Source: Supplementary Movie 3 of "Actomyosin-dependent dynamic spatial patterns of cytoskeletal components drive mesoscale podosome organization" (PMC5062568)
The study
The authors film fluorescently labelled cytoskeletal proteins in human primary dendritic cells, grown from blood monocytes, and use image analysis to study podosomes. These are small adhesive structures on the underside of the cell, each with a dense F-actin core surrounded by a ring of adaptor proteins such as vinculin and talin. Many podosomes are grouped in a cluster.

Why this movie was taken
It is part of the basic description of podosome clusters, with no drug treatment described. The cell was transfected with LifeAct-RFP, a probe that binds F-actin, and seeded in a glass-bottom dish. It is a single greyscale panel in which brighter means more LifeAct signal; the podosome cores are seen as bright dots. Confocal microscopy at 37 °C, one frame every 15 s; the printed clock runs from 0 to 23 min. The methods say that movies without vector maps, like this one, are shown as a three-frame moving average. Scale bar 10 µm.

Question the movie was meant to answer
How, if at all, does the F-actin signal in the podosome cluster change over time and space, and are changes in different podosomes related?

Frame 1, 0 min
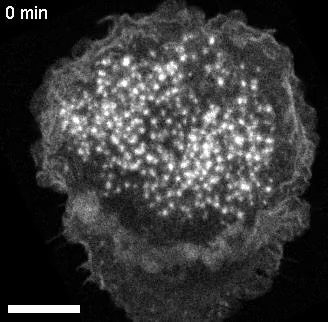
This dendritic cell has gathered nearly 300 podosomes, about 1.1 µm apart, into one cluster about 30 µm across on its underside, where it grips and probes the substrate. Each LifeAct dot is an F-actin core. In podosomes generally, Arp2/3 and WASP build the core as branched actin pushing against the membrane. Vinculin binds a ventral set of filaments linked to the integrin ring, while a dorsal set, crosslinked by myosin IIA, runs between neighbouring cores and may pass force among them (PMC6858452); neither the filaments nor the rings can be made out here. In mouse dendritic cells, podosome actin recovers from bleaching with a half-time of about 13 s (PMC4179490), so a podosome can persist while its actin content rises and falls. The movie asks whether these changes are independent or coordinated between neighbours.

The cluster is already mature and fills much of the ventral surface, but its actin is uneven: cores are bright and crowded on two sides, dimmer in the middle, and sparse toward one edge. One frame cannot tell whether the dim cores are young, dissolving or briefly low in actin. On another side the cluster meets an actin-poor zone, bounded farther out by a broad actin band that may be thick cortex or a ruffle. The cell margin is ruffled and bears a few thin spikes, so actin is also organised into protrusions there, without obvious thick stress fibres.

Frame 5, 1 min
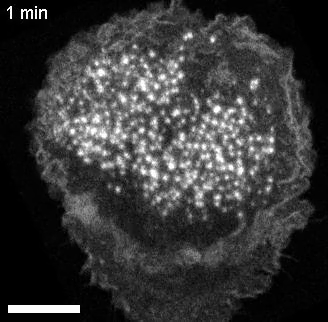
The cluster is remodelling regionally: neighbouring podosomes lose their actin cores together while most of the cluster persists. In the sparse sector near the cell edge, a group of cores fades within the first 15–30 s, leaving a faint LifeAct haze and a few bright survivors. Cores along the opposite border, facing the actin-poor zone, also thin out to a few, more gradually. Such grouped loss suggests a shared local cause, perhaps reduced Arp2/3 activity or integrin grip, or a change in tension passed between linked podosomes. Local lifting of the membrane out of focus could look similar.

Inside the cluster, the crowded bright patch on one side becomes more even and some cores brighten toward the middle, so high actin is not fixed to particular places. This is consistent with rapid core turnover, but one minute cannot show whether the changes oscillate or travel, and the frame averaging blurs their exact order.

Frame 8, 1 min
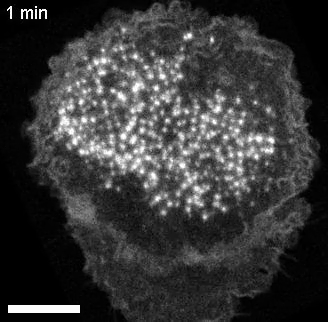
The podosomes are redistributing actin among themselves in neighbourhoods while the cluster keeps its overall place. In the crowded patch near one flank, strong LifeAct signal moves over 45 s from cores inside the patch to those along its outer border and the rim facing the actin-poor zone, leaving the patch interior dimmer. Several landmark cores stay put, including the isolated pair near the cell edge, so this looks more like neighbouring cores gaining and losing actin in sequence than podosomes migrating. Such a shift could come from local tension or an actin-assembly signal passing between linked cores, but 45 s is too short to call it a wave.

Turnover continues too: a small core-free gap opens by the last frame among the upper cores, while a few small cores appear in the dark central gap. One bright survivor in the sparse sector fades away within about 30 s, so survival there was only temporary, unless it left the focal plane.

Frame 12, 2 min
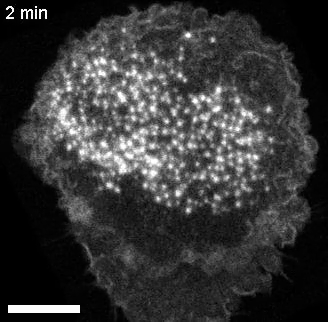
The podosomes are passing high core actin on to neighbouring groups while most of the array holds its place. Along the border facing the actin-poor zone, the brightest LifeAct stretch begins near the cluster's flank and extends over about a minute toward the middle, ending as a thick band of strong cores. Behind it, the interior of the flank patch dims. A small pair of cores just outside this border stays put and brightens, so local actin gain explains the shift better than podosome migration. The spread is wave-like, though cores along its path were already moderately bright. It would fit tension or an assembly signal passing between linked podosomes.

Other neighbourhoods change differently: cores along the notch on the opposite border brighten, the bright group at the far flank weakens, and several cores at the tip facing the actin-poor zone fade. The gap among the upper cores becomes less distinct, so it may have been a temporary loss of actin. Meanwhile, the cell margin bulges outward beside the flank patch.

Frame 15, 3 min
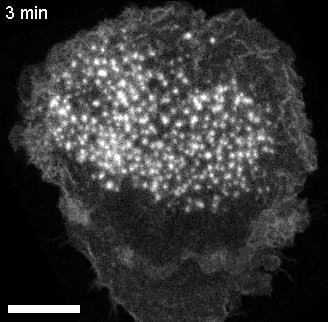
The podosomes in the border band are losing their high actin almost as quickly as they gained it, so it behaves as a passing state. The band breaks up first at its end near the middle, within about 30 s, leaving separate cores of moderate LifeAct signal. Strong signal remains just inside the flank, where cores and the haze between them brighten again. The earlier spread therefore does not continue as a compact front. Groups of neighbours rise and fall together, consistent with coupling through tension or local actin assembly, though a shared local cause without cell-to-core signalling would fit too.

Deeper in the cluster, several cores stand out more sharply as the signal around them falls, and a round, actin-poor hole about 1 µm wide develops among the upper cores. It could mark a lost podosome or a membrane pit. Of the pair outside the border, one core fades while the other stays bright, so coupling between neighbours is not strict. The margin beside the flank ruffles farther outward.

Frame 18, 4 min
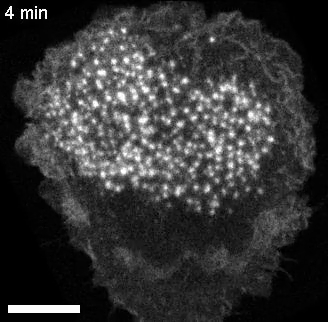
The podosomes of the flank patch repeat their earlier sequence. High LifeAct signal leaves the patch interior within about 15-30 s, appears in cores and haze at its outer corner, then lies along the border facing the actin-poor zone by 4 min. A similar outward shift happened around 1-2 min, so this neighbourhood has now cycled from inside to border twice. Recurrence makes random, independent flicker less likely and favours a travelling rise in core actin, though two rounds do not establish a fixed period. Tension passed through the inter-core filaments, or an excitable actin-assembly signal in the membrane, could carry it.

Single podosomes are also turning over. One of the isolated pair near the cell edge loses its core over about 30 s while its partner persists, and small cores sharpen nearer the margin above the cluster. The round hole closes within about 45 s, so it was temporary; actin probably refilled it or neighbouring cores closed in.

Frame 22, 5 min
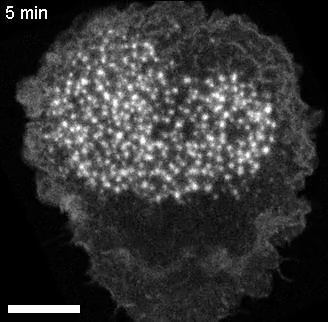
The podosomes in the middle of the cluster lose actin as a neighbourhood, thinning the link between its two halves. Within about 15 s two core-free gaps, each 1-2 µm wide, appear on either side of a persistent core. They stay open for the rest of the minute, and the thinning reaches up toward the notch. Cores beside the gaps stay bright, so the loss is local. Either the cores have disassembled or the membrane there has lifted out of focus.

The tip facing the actin-poor zone also dissolves, mostly within 30-45 s, drawing that border back about 2 µm without visible sliding of the remaining cores. The surviving core of the isolated pair near the cell edge fades too.

On the far flank, the interior dims into a gap while rim cores become prominent, resembling the inside-to-border shift seen in the flank patch. The patch's own border band breaks into separate, more even cores, again a transient state. Coupling therefore probably acts within neighbourhoods, without synchronising the whole cluster.

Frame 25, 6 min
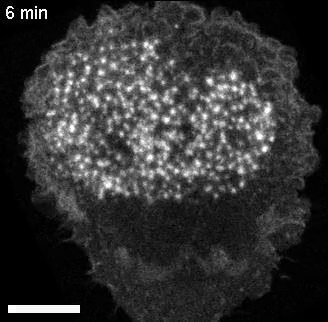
The podosomes of the flank patch lose actin from the inside for a third time, and their neighbours gain it on both sides of the depleted area. In the patch's inner part, moderately bright cores dim within about 30 s, and by 6 min they leave an irregular gap roughly 2-3 µm long. As it opens, LifeAct signal rises toward the cluster's middle, as cores and dense haze between them, and at the outer corner of the border facing the actin-poor zone. A rise that leaves a low-actin area behind it would fit a wave passing through linked cores, with a recovery phase in which actin assembly is reduced, though simple local disassembly could also open the gap.

The middle of the cluster is recovering: cores and haze partly refill one of its two gaps while the other narrows, so that loss was largely reversible. The far-flank gap also becomes less distinct. Beside the flank patch, the bulging margin flattens back, so its protrusion was transient too.

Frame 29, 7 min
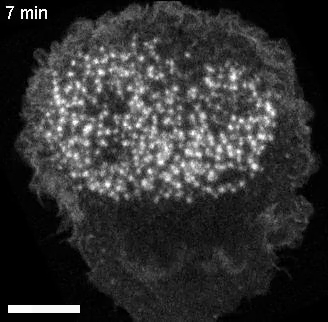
The podosomes lose core actin in one neighbourhood while the next stays high, a pattern that favours travelling changes over independent flicker. Between the flank patch and the upper cores, a group dims and within about 30-45 s leaves a second, 2-3 µm gap, separated from the flank patch's earlier gap by a bridge of surviving cores. LifeAct signal stays or becomes high on its inner side. The dense cores and haze that had risen beside the earlier gap also shift 2-3 µm farther toward the middle and the actin-poor zone over the minute.

In the far-flank group, interior cores fade by 7 min while rim cores stay bright, repeating the inside-to-border pattern. Near its lower border, a slit opens behind a row of persistent cores. The remaining gap in the middle refills, confirming reversible loss. Locally excitable actin assembly or tension relayed between cores could explain this; LifeAct alone cannot separate them.

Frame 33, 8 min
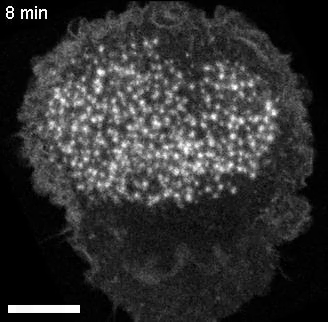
The podosomes in both depleted areas of the flank side regain actin, so these gaps were a low phase of core assembly and not lasting loss of adhesion sites. The lower gap and the one toward the upper cores shrink within about 15 s and refill by 30-45 s, with separate cores inside them and not only at their edges. Such quick recovery suggests that some podosome scaffold probably survives the low phase, but vinculin or talin would be needed to show it.

High actin meanwhile moves on: the dense cores and haze beside the lower gap break up, and the brightest group now lies 3-4 µm farther toward the far flank. New small gaps open near the border facing the actin-poor zone, just beyond the refilled area. This loss, recovery and forward shift supports travelling waves.

Other losses have not recovered: the slit near the far-flank border opens outward as much of its outer row fades, the notch deepens, and cores thin out near the upper flank margin.

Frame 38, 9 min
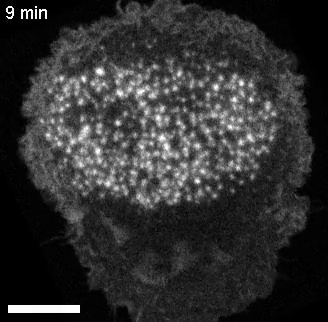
The podosomes on the flank-patch side go through another rise and fall of core actin, now nearer the upper cores, and this round shows the sequence clearly. Cores there brighten together over the first 30 s, then dim, and in the last 15-30 s two gaps of roughly 2-4 µm open in the same area, with a few cores persisting inside and around them. As they open, strong LifeAct signal lies on both sides, toward the upper border and the patch's lower part. A low phase right after a high one fits excitable actin assembly, or tension that builds and then relaxes through linked cores.

The gaps near the border facing the actin-poor zone merge and enlarge by mid-interval, then largely refill, another reversible loss.

By contrast, the outlying cores near the upper margin fade almost together within 30-45 s, leaving faint traces. The notch partly fills, so the upper border becomes straighter. The cluster may be pruning its edge there, though membrane lifting could look alike.

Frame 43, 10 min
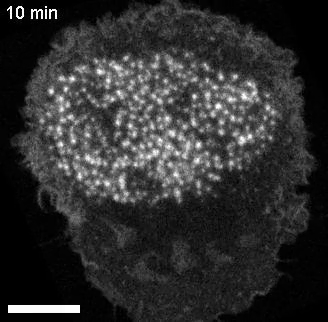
The podosomes continue their cycle of high and low core actin, and the low phase now reaches the lower flank patch. Of the two earlier gaps, the one nearer the middle partly refills with separate cores on its middle-facing side, while a narrow strip stays depleted. Beside it, a bright group in the patch dims to small, weak cores, leaving strong cores along the patch's rim.

Near the border facing the actin-poor zone, cores and haze build into a dense band by about 30 s. A gap then opens beside it and widens within 30-45 s to roughly 4 µm, between bright flanks. High signal next to expanding depletion again fits a travelling rise with a recovery phase, whether carried by tension or excitable assembly.

Farther along this border, on the far-flank side, about half of the outer cores fade and do not return within the interval, drawing the edge in by about 3 µm. Late in the minute, separate gaps appear in the upper middle and far-flank interior, so neighbourhoods remain unsynchronised. The upper border regains cores about 1 µm farther outward, so the cluster loses ground on one side while gaining on another.

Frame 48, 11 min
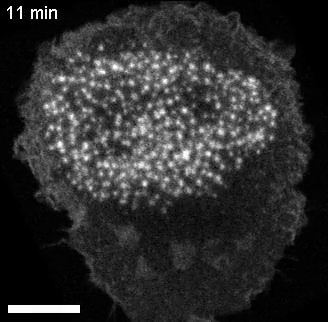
The podosomes again show high core actin travelling ahead of a spreading low phase, now through the lower middle of the cluster. Cores between the flank patch and the middle brighten into a compact group by about 30-45 s while a gap opens on their flank side. The group then dims, and strong LifeAct signal appears in cores about 5 µm toward the far flank as the gap lengthens to roughly 3 µm. The gap in the upper middle also widens and extends about 3 µm toward the far flank. This repeated order favours a relayed change in assembly or tension.

The wide gap near the border facing the actin-poor zone refills with distinct cores within about 45 s, confirming its reversibility, and a few cores appear 1-2 µm beyond that border and the upper one, so the array may be extending slightly there.

At the margin beside the flank patch, a small actin ring closes or disperses late in the minute, possibly a ruffle or macropinocytic cup.

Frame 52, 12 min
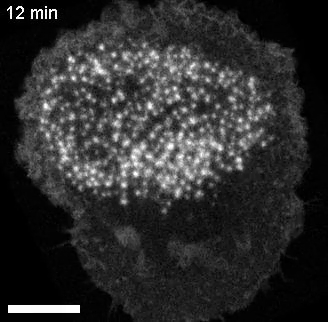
The podosomes on the lower side of the cluster raise their core actin together while a low phase spreads behind them. The compact bright group near the middle breaks up within about 30 s. Cores and haze nearer the border facing the actin-poor zone then build into a bright field roughly 10 µm long. From about 45 s a narrow, actin-poor slit 4-5 µm long opens on the side of this field toward the middle. High signal with depletion trailing it again fits a relayed rise and recovery, and here it involves dozens of podosomes.

On the flank-patch side, the interior thins from the first 15 s, and gaps open below the upper cores and in the lower patch while rim cores stay strong, another inside-to-border shift. Meanwhile, the earlier lower gap refills with distinct cores, and the upper-middle gap mostly refills. Directions thus differ between neighbourhoods, which argues for local initiation, through tension or excitable assembly, over one cluster-wide pacemaker.

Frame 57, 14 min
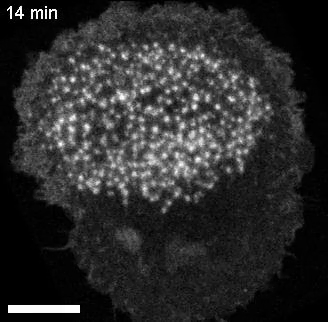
The podosomes on the flank-patch side now reverse their usual direction: the outermost rim cores lose actin while cores 2-4 µm inside gain it. By 14 min the outer row is mostly faint and a bright group stands just within it, so a travelling rise need not always run outward.

The low phases shift too. The gap below the upper cores fills within about 45-60 s, ending with a bright knot of cores and haze at its inner edge, while a new gap opens 3-4 µm farther toward the middle. The lower-patch gap regains cores as a dim area develops beside it, also toward the middle, and the earlier slit refills. Displacement of the low phase, with recovery behind it, fits relayed assembly or tension with a recovery period.

The large bright field breaks into more separate cores. Its strongest signal narrows toward the middle and far flank, and small gaps open near the border facing the actin-poor zone, leaving arcs of cores along it. Even this broad rise was therefore transient.

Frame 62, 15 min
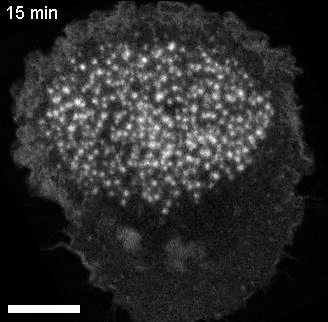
The podosomes pass high core actin into the middle of the cluster while a low phase opens behind it. The bright knot below the upper cores fades within about 30 s and gaps appear at its site. A group of cores and haze then rises 4-5 µm away in the middle, and by 15 min high LifeAct signal extends farther toward the lower middle. The earlier gap nearer the middle fills, while a smaller one persists beside it. Rise followed by depletion again fits a relayed change in tension or assembly.

The low phase also spreads through the lower flank patch by about 45 s; distinct cores then refill most of it, leaving a thin strip. A slit beside the bright field's remnant opens and refills within a minute, and the remnant disperses.

On the flank-patch side, the inner bright group dims as cores toward the upper flank rim brighten, so last minute's inward shift was brief. The far-flank border facing the actin-poor zone also strengthens, but that sector's upper corner weakens, showing continued local timing.

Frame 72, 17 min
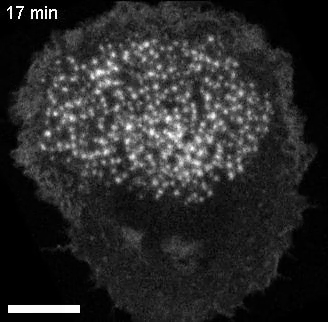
The podosomes gather high core actin into one broad neighbourhood in the middle and lower middle of the cluster, while low phases spread around it. A band of strong cores along the lower side is fairly diffuse for the first minute, then condenses into a bright field. A narrow gap, about 3-4 µm long, opens on its flank-patch side as it brightens. In the last 15-30 s the strongest signal shifts 2-3 µm toward the far flank, and small actin-poor holes appear within the field. High actin moving ahead of depletion again fits relayed tension or excitable assembly.

Cores near the upper flank dim at first, then brighten together over the last minute into a compact knot. The area below the upper cores dims after its own rise, ending with a slit on its far-flank side. The flank patch thins inside, leaving a row of bright cores near its lower edge.

Cores along the flank-side stretch of the border facing the actin-poor zone weaken together, drawing it back about 2 µm. A notch farther along opens and largely refills, so the border loss may also be reversible.

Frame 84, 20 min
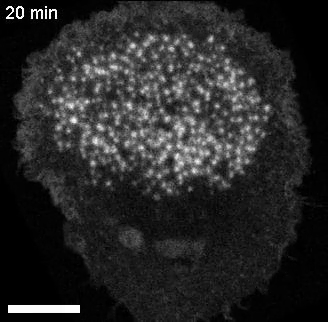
The podosomes complete another rise, fall and rise of core actin in two neighbourhoods, so both have the capacity to recover and rise again. The bright field in the lower middle first spreads into more even cores over 1-1.5 min; a compact bright group then re-forms by about 20 min, mostly toward the far flank, with an actin-poor gap above it. The knot near the upper flank also fades, and a row of strong cores returns close to its site about 2-2.5 min after the first, beside low-actin gaps. Such spacing would fit a recovery time set by actin turnover and tension, but it is too irregular to call a clock.

The flank-side stretch facing the actin-poor zone regains cores within a minute, confirming that loss was reversible. Later, cores at the lower flank corner disappear, drawing the edge in about 2 µm, while the nearby cell margin also retracts. Upper cores appear about 1 µm farther outward, so the array is remodelling its outline slowly while its actin cycles faster.

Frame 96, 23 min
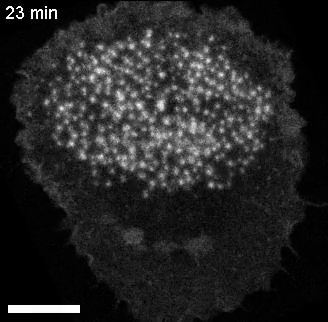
The podosomes in the lower middle relay high core actin inward, away from the border facing the actin-poor zone. The bright group first spreads toward the flank patch over about a minute, then loosens, and by 23 min a dense field of cores and haze lies about 3 µm deeper. Behind it, a gap of 2-3 µm opens late near the far-flank border, where nearby cores also weaken. Low phases above the field open and shift position over the same period.

The upper-flank cores intensify, spread slightly outward, then share high actin with neighbours 3-4 µm toward the middle. Meanwhile, the flank interior dims before regaining cores, and a gap opens among the upper-middle cores in the last 15-30 s, around a surviving core.

Over 23 min, then, core actin rises and falls in related neighbourhoods, with wave-like shifts of variable direction inside a persistent cluster. Coupling through myosin-tensed filaments or excitable Arp2/3 assembly remains probable, but LifeAct alone cannot show which.

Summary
This dendritic cell keeps nearly 300 podosomes in one persistent cluster on its underside while the F-actin in their cores rises and falls. Groups of neighbouring cores gain and lose LifeAct signal together, usually within 15-60 s, while landmark cores stay in place, so actin turnover explains the shifts better than migration. In the flank patch, high actin moved from the interior to the border at about 1-2 min and again by 4 min. Gaps opened at 6-7 min and refilled by 8 min as high signal appeared farther on. Similar sequences followed at 9-12 min, the flank-patch direction briefly reversed at 14 min, and the lower middle rose, fell and rose again by 20 min. The outline changed more slowly: the upper sector that lost its cores by 4 min was repopulated by 14 min, while the far-flank corner facing the actin-poor zone lost most of its cores by 5 min and stayed sparse. Myosin-tensed filaments between cores, excitable Arp2/3-driven assembly, or diffusing actin monomers (proposed in PMC10202956) could provide the coupling, but none was labelled.

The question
Core actin fluctuates in both time and space, and changes in neighbouring podosomes are related. Signal changes are correlated between places up to about 3-4 µm apart and unrelated beyond that; a local state is mostly forgotten within about a minute. High actin also moves between neighbourhoods while a low-actin gap opens behind it, like a travelling wave. The clearest case runs from about 6 to 8 min, when places along an 8-9 µm path toward the far flank peak in turn, an apparent speed near 4 µm per minute; 9, 11-12 and 14-15 min show similar relays. Coordination is local, since neighbourhoods differ in timing and direction. Rises return to the same place after roughly 2-4 min, too irregularly to fix a period; other dendritic cells gave 5-8 min for individual podosomes (PMC10202956). The movie answers the question well for coordination, but not for its cause, and focus changes may contribute to some losses.

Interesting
Podosome gaps often refill with distinct cores within 30-60 s, so adhesion scaffolds may outlast their actin. In mouse dendritic cells, β2 integrin does outlast the cores, and about 17% of sites host a new core later (PMC4179490). I am confident of the refilling and unsure about the scaffold here. Two-colour imaging with integrin, vinculin or talin, preferably by TIRF, would test this.

The podosomes barely invade the actin-poor zone, and the zone instead expands into the cluster: the far-flank border retreats about 5-6 µm by 12-14 min without recovering, while the flank-side border advances and then falls back. The nucleus, thick cytoplasm or poor substrate contact could exclude podosomes. I am confident of the retreat, but its cause is a guess. Nuclear and membrane labels with interference reflection microscopy could separate these options.

The broad actin band beyond the actin-poor zone breaks up over the first 8-10 min, leaving two or three diffuse patches, two of which persist to the end. It fades relative to the cell body beside it, so bleaching alone does not explain this. The cell may be dismantling a ruffle or thick cortex, perhaps freeing actin or Arp2/3; this is a guess, and a shift in focal plane is possible. Confocal stacks with a membrane label would show where the band lies. The ruffled margin also dims, but only about as much as the whole cell, which loses roughly a third of its signal, so less ruffling cannot be claimed.

